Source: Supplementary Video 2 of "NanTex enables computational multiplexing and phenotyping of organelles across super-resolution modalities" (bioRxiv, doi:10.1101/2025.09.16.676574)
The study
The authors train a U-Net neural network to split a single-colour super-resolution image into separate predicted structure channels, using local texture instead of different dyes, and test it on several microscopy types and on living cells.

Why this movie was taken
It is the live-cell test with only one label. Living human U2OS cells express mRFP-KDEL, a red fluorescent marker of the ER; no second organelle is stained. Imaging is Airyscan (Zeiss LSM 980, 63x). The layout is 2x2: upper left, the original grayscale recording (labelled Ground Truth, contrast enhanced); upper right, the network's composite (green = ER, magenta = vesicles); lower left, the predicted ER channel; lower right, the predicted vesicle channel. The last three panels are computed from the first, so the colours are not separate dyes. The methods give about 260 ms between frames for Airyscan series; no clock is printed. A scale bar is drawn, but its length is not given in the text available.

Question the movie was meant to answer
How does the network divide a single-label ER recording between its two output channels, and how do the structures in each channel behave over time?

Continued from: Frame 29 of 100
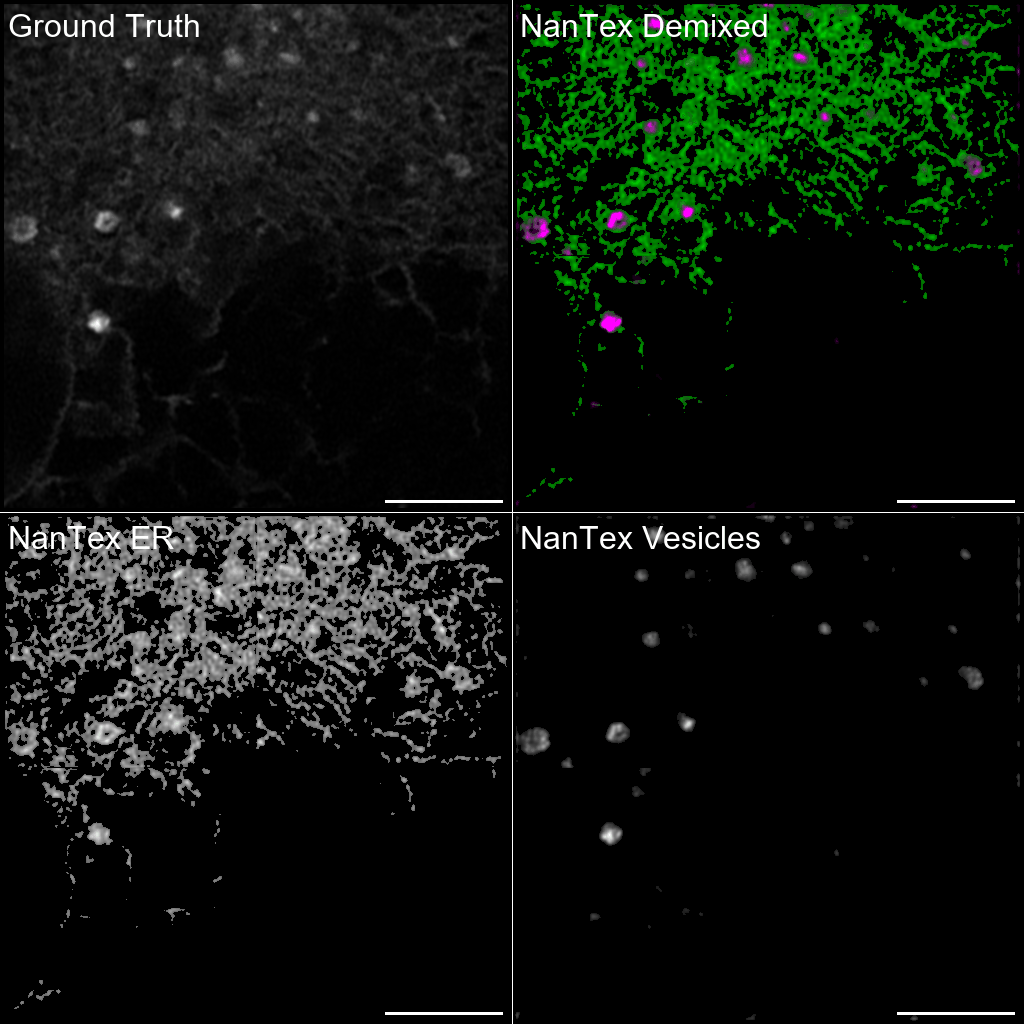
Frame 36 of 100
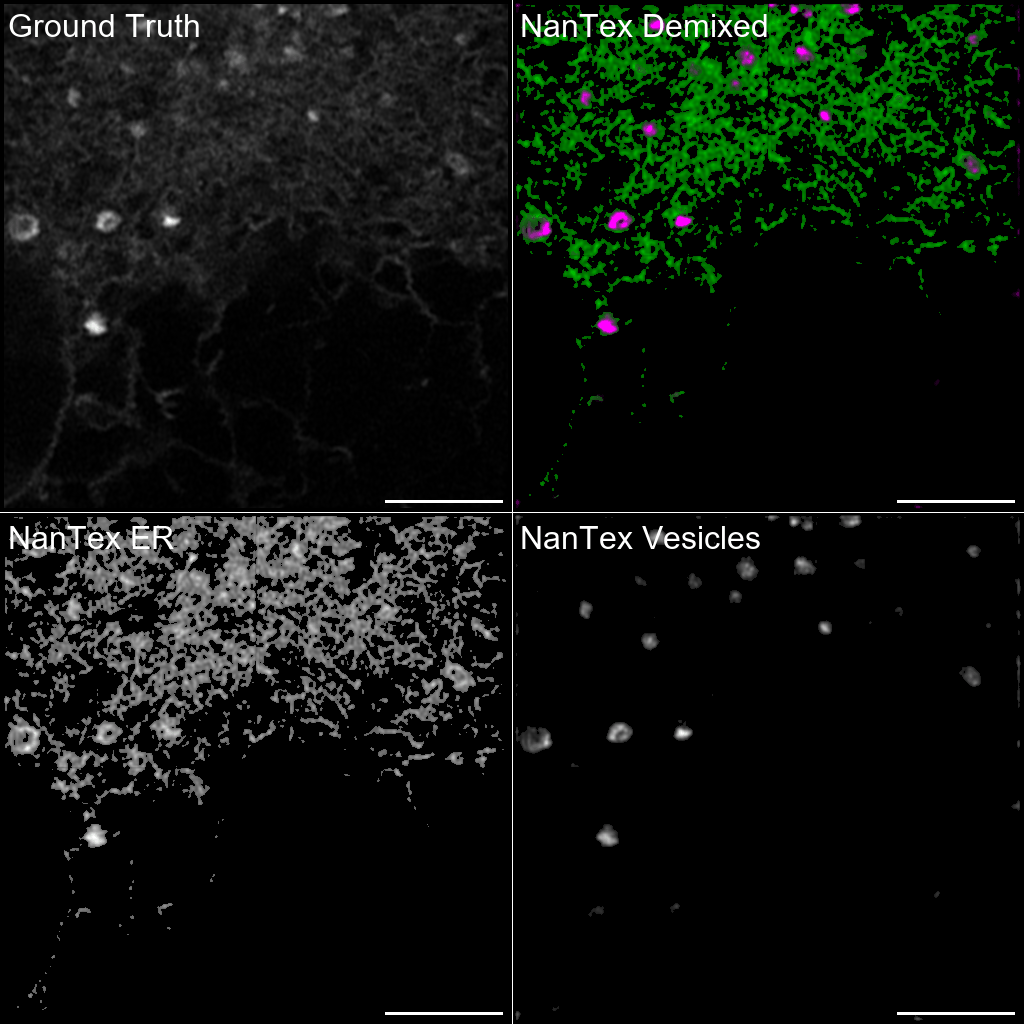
Peripheral ER tubules keep changing shape over about 1.8 s, and some now look more connected. The wedge that had lacked a lower edge is again a closed, rounded loop on its stalk, so defocus or brief distortion is likelier than lasting detachment. A tubule leaving the dense ER, previously interrupted, can now be followed into the sparse network, while the box below the isolated body gives way to branches and a smaller loop. Sliding junctions, extension and fusion could do this; refocusing could mimic it.

The brightest body again reverses, stepping about half its width toward the periphery mid-interval and then pausing, while the rings barely move. Repeated reversals suggest a tethered body pulled both ways, or confined diffusion. Within the dense ER, one body fades as another appears several widths away; a fast run or two bodies changing focus are both possible.

The ER prediction still fragments the tubules. Its straight line at the dense margin vanishes without a matching ER loss, so it was probably a processing seam.

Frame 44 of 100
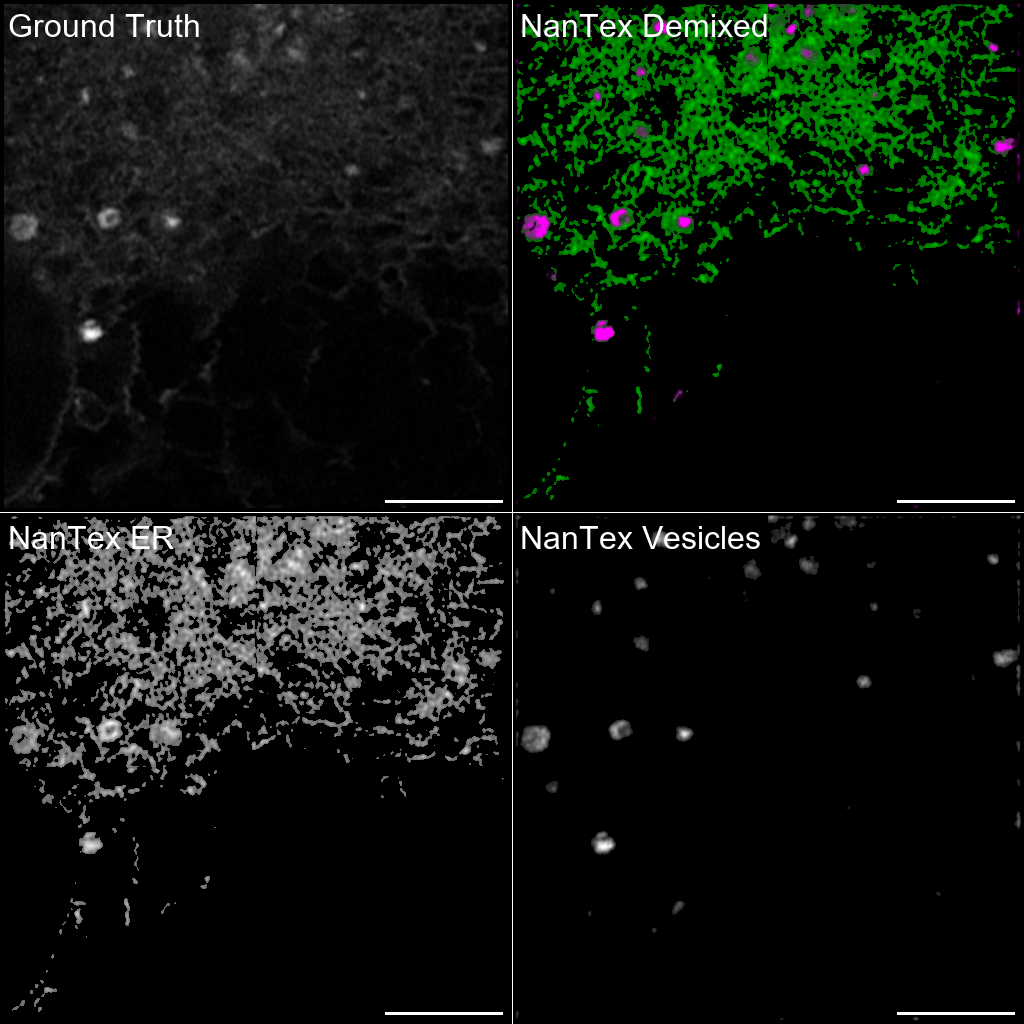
The main event over about 2.1 s is a long run by one small compact body. After resting deep in the dense ER, it crosses about six of its own widths toward the thin side of the network, mostly within the first 1.6 s, then stops and brightens near the dense margin. A path this long and directed fits motor transport along a microtubule far better than confined diffusion or local ER tugging.

Other bodies behave independently. A bright body enters from the field border opposite the rings late in the interval and moves slightly inward, while the elongated body that had rested nearby gradually fades in place, probably out of focus. The isolated body steps over half its width outward early on, then slips part of the way back, as a brief pull on a tethered body might produce. The brightest body barely moves but dims to a bright spot on a fainter disc, suggesting that the marker fills it unevenly. The outer ring's core also looks less distinct; tilt or focus could explain both.

In the sparse ER, the small loop below the isolated body rounds up, while the stalked loop becomes irregular and its stalk fainter. Shifting junctions and tension fit, though defocus contributes. The outer ring draws stronger vesicle assignment without proving a new identity.

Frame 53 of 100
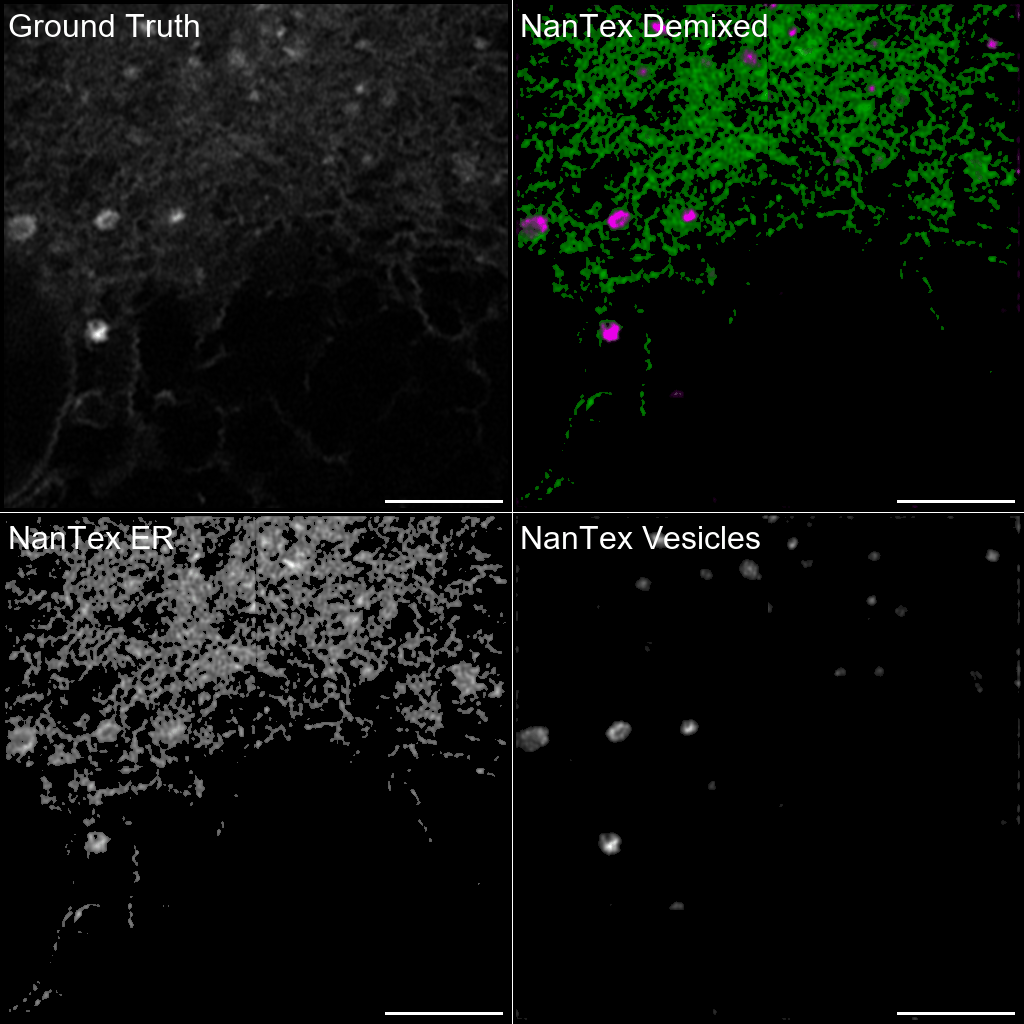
Bodies in the dense ER turn over quickly while those along its margin only creep, over about 2.3 s. The body that had just entered from the field border disappears within two or three frames, and the compact body that had run to near the dense margin fades over the first second, almost where it stopped. A diffuse patch returns later where the elongated body had faded. Reversal out of the field or defocus is likelier than breakdown at this speed, and the return in place favours focus for that body.

The isolated body creeps sideways by about a third of its width, mostly in the first half, toward the neighbouring long tubule. The brightest body's spot shifts into the dense ER while the faint disc beside it barely moves, so they may be two touching objects rather than one unevenly filled body, as I suggested earlier. The inner ring turns oval with a less distinct core, probably by tilting.

Peripheral ER stays mobile: the loop below the isolated body flattens and looks partly open, while the stalked loop gives way to a longer curved tubule bordering a polygon. Junction sliding fits, as does refocusing. The ER prediction recovers part of that tubule.

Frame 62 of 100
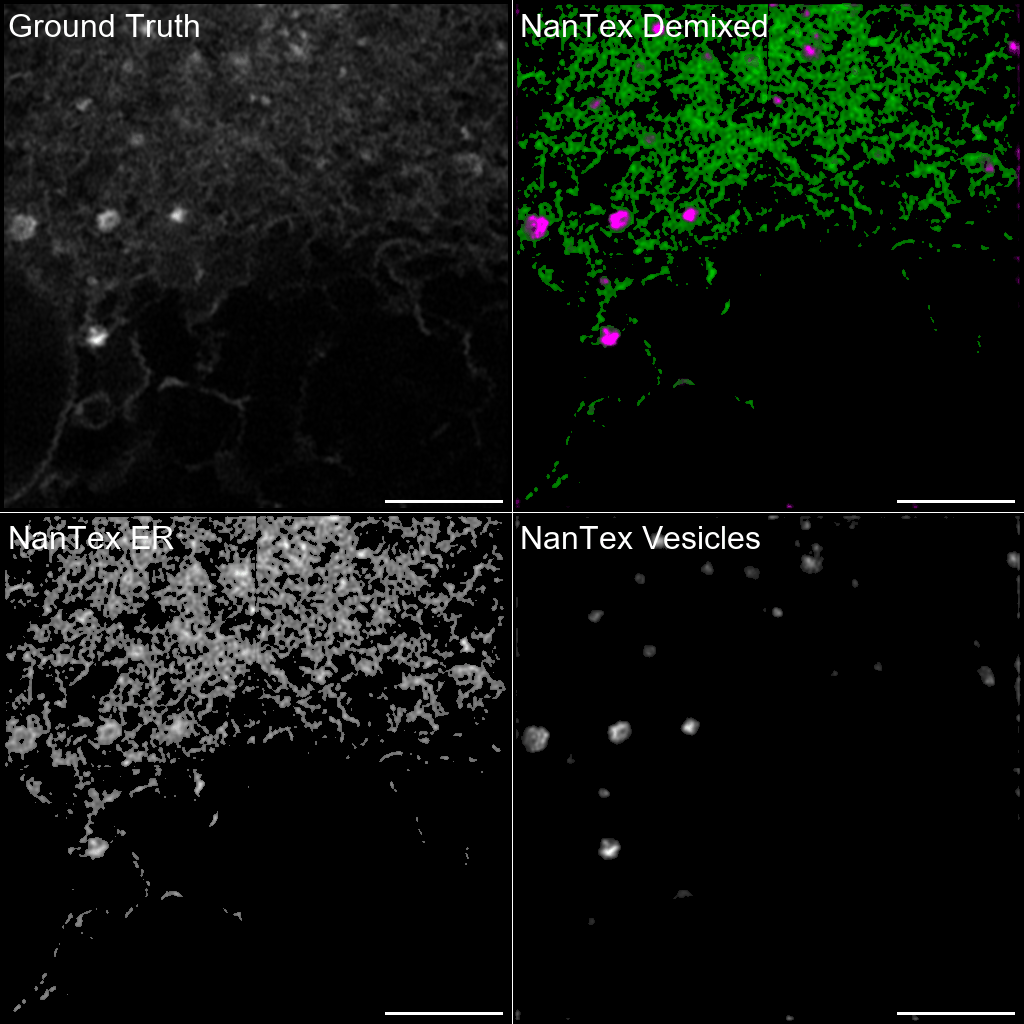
Peripheral ER tubules keep moving over about 2.3 s, and one junction reorganises markedly. The small spot beyond the long tubule curls into a hook and, after about half a second, briefly meets a strand coming down from the dense ER and the branched tubule in a Y, then reappears as a bead. It had been classed as a vesicle, but its connections show it was probably a tubule tip or bend. In the second half it stretches into an arc continuous with the branched tubule. The long tubule beside the isolated body, nearly straight at first, kinks toward this arc and away from the body, and the two touch twice before a small gap shows again. A new or forming junction pulling on the long tubule would explain both changes, though a tubule rising into focus could contribute. In other U2OS cells, atlastin tethers and fuses such tubules [PMC5021524]. The strand from the dense ER curls into a small eyelet.

The loop below the isolated body closes into a ring again, so its earlier opening was probably distortion or defocus. A thin strand now links that body toward the dense ER, supporting a tether, although contact is not proven. The body creeps only slightly outward, while both rings and the brightest body stay nearly still.

Within the dense ER, small bodies brighten and fade in different places, too intermittently to tell transport from focus changes. The network divides the arc between both classes.

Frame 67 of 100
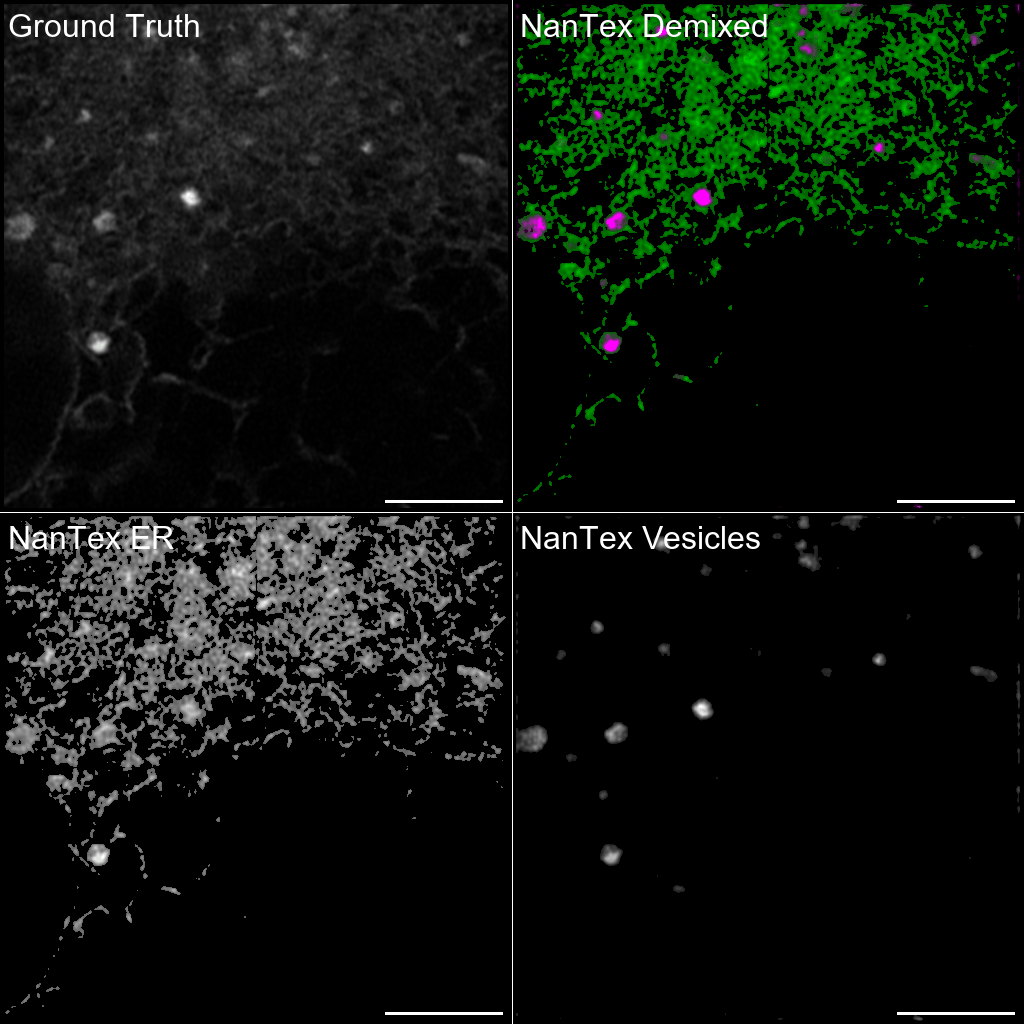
The brightest body makes another stop-and-go move. It holds still for about 0.8 s, then travels roughly one width into the dense ER over the last two intervals, fastest in the first. Its marker signal brightens and rounds up as it starts, so it probably turned or rose into focus while a motor or attached ER pulled it. No faint disc is clearly left behind, which weakens my suggestion of two touching objects and again favours one unevenly filled body.

The isolated body shifts about a third of its width outward. The strand that reaches it from the dense ER persists through the move, with a small knob on it, and a second short tubule comes to lie along its opposite flank. ER on both sides fits a tethered or cradled body, though contact is still not proven. The rings barely move.

In the peripheral ER, the recently formed arc straightens into a branched tubule, as tension would produce. The hooked tubule at the opposite side opens into a more angular mesh, by junction sliding or refocusing. The ER prediction briefly recovers part of that hook, then loses it although tubules remain in the recording.

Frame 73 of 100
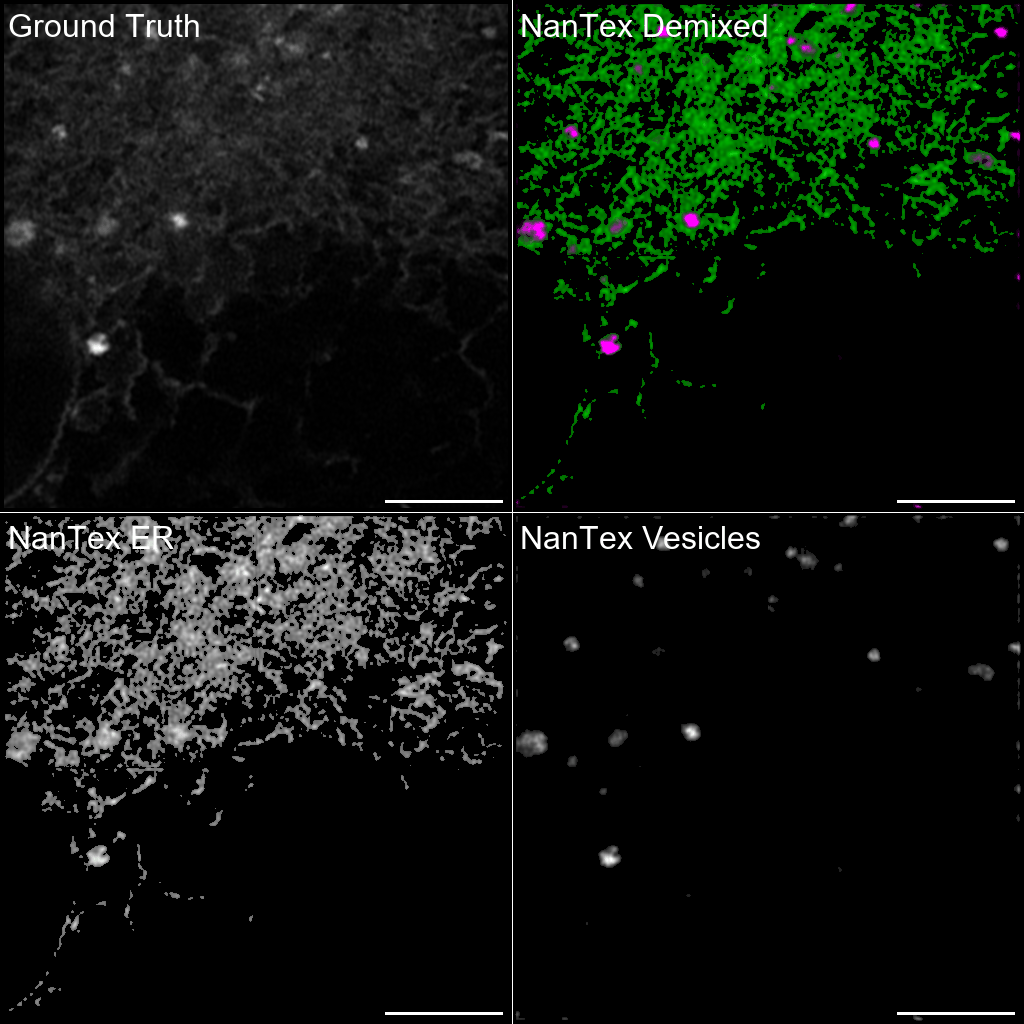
Peripheral ER tubules look more connected over about 1.6 s. The hooked tubule hanging from the dense ER, which ended freely beside the branched tubule, now runs into it at an apparent three-way junction. The branched tubule also reaches back to the tubule beside the isolated body, so the strands begin to enclose a polygon. At the opposite side, short pieces become one longer, kinked tubule. Tubule extension followed by fusion would explain this, although refocusing could reveal existing links. The ER prediction recovers only fragments of the new connections.

The brightest body reverses again, moving just over one width back toward the periphery: quickly at first, then almost pausing, with a final step. This supports opposing pulls on a tethered body. A smaller body in the dense ER instead travels about two widths toward the ring side without clear reversal, more like motor transport. The isolated body and both rings barely move. The inner ring dims and loses vesicle assignment, probably through tilt or defocus.

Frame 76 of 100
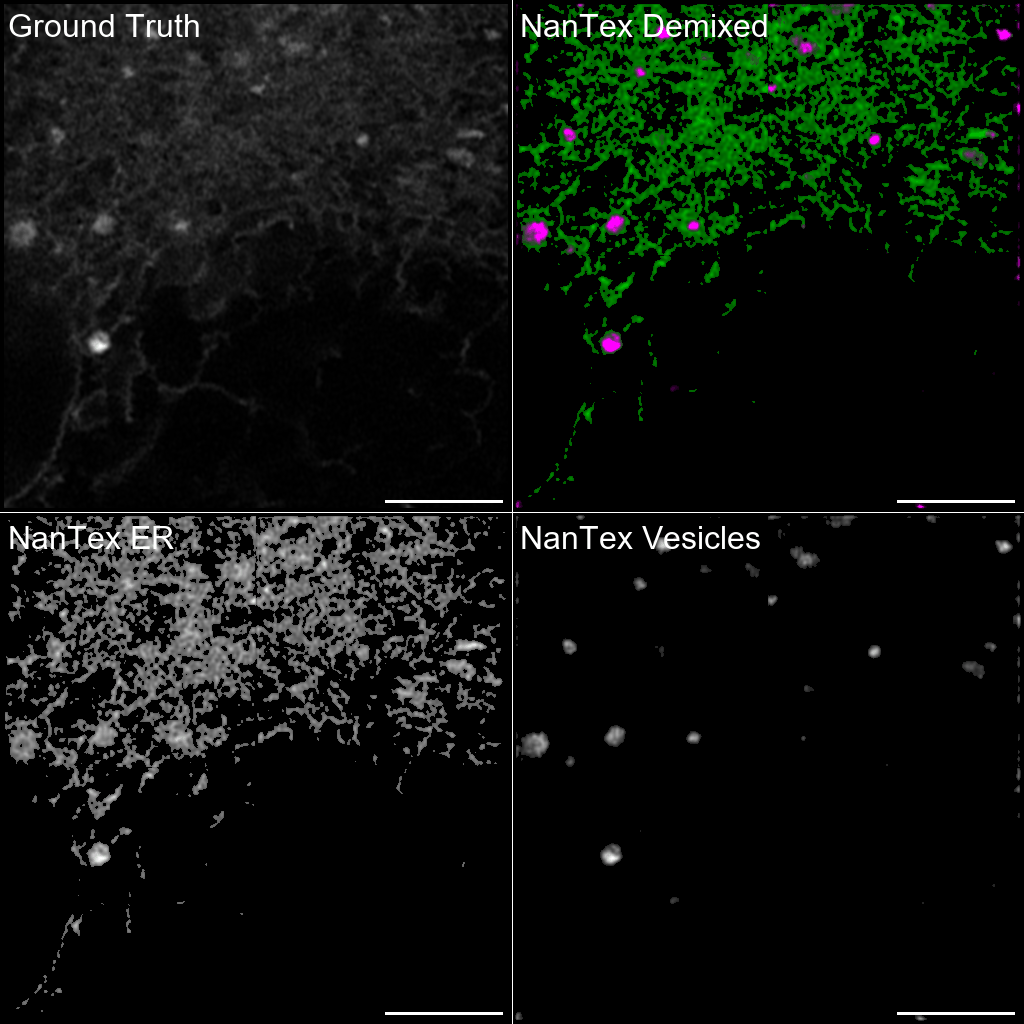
The inner ring regains its mRFP-KDEL signal within about 0.8 s, and its vesicle assignment recovers from the first interval. A reversal this quick supports the earlier reading of tilt or defocus rather than loss of contents. The brightest body does the opposite: after its outward run it stays almost in place but dims and looks smaller, so it probably turned or sank slightly out of focus. The isolated body and outer ring barely move.

Opposite the rings, a body at the field border moves one to two widths into the dense ER, mostly early, and looks stretched along its path. A motor-driven carrier or a pulled ER element would fit; the network shifts it largely from vesicle to ER, which does not settle its identity.

The branched peripheral tubules keep their main junction while bending into a smoother curve. On the far side, the kinked tubule bows into a partial loop, and the loop below the isolated body looks more open. Tension and junction sliding fit, with refocusing possible. The ER prediction loses most of the branch, although it persists in the recording.

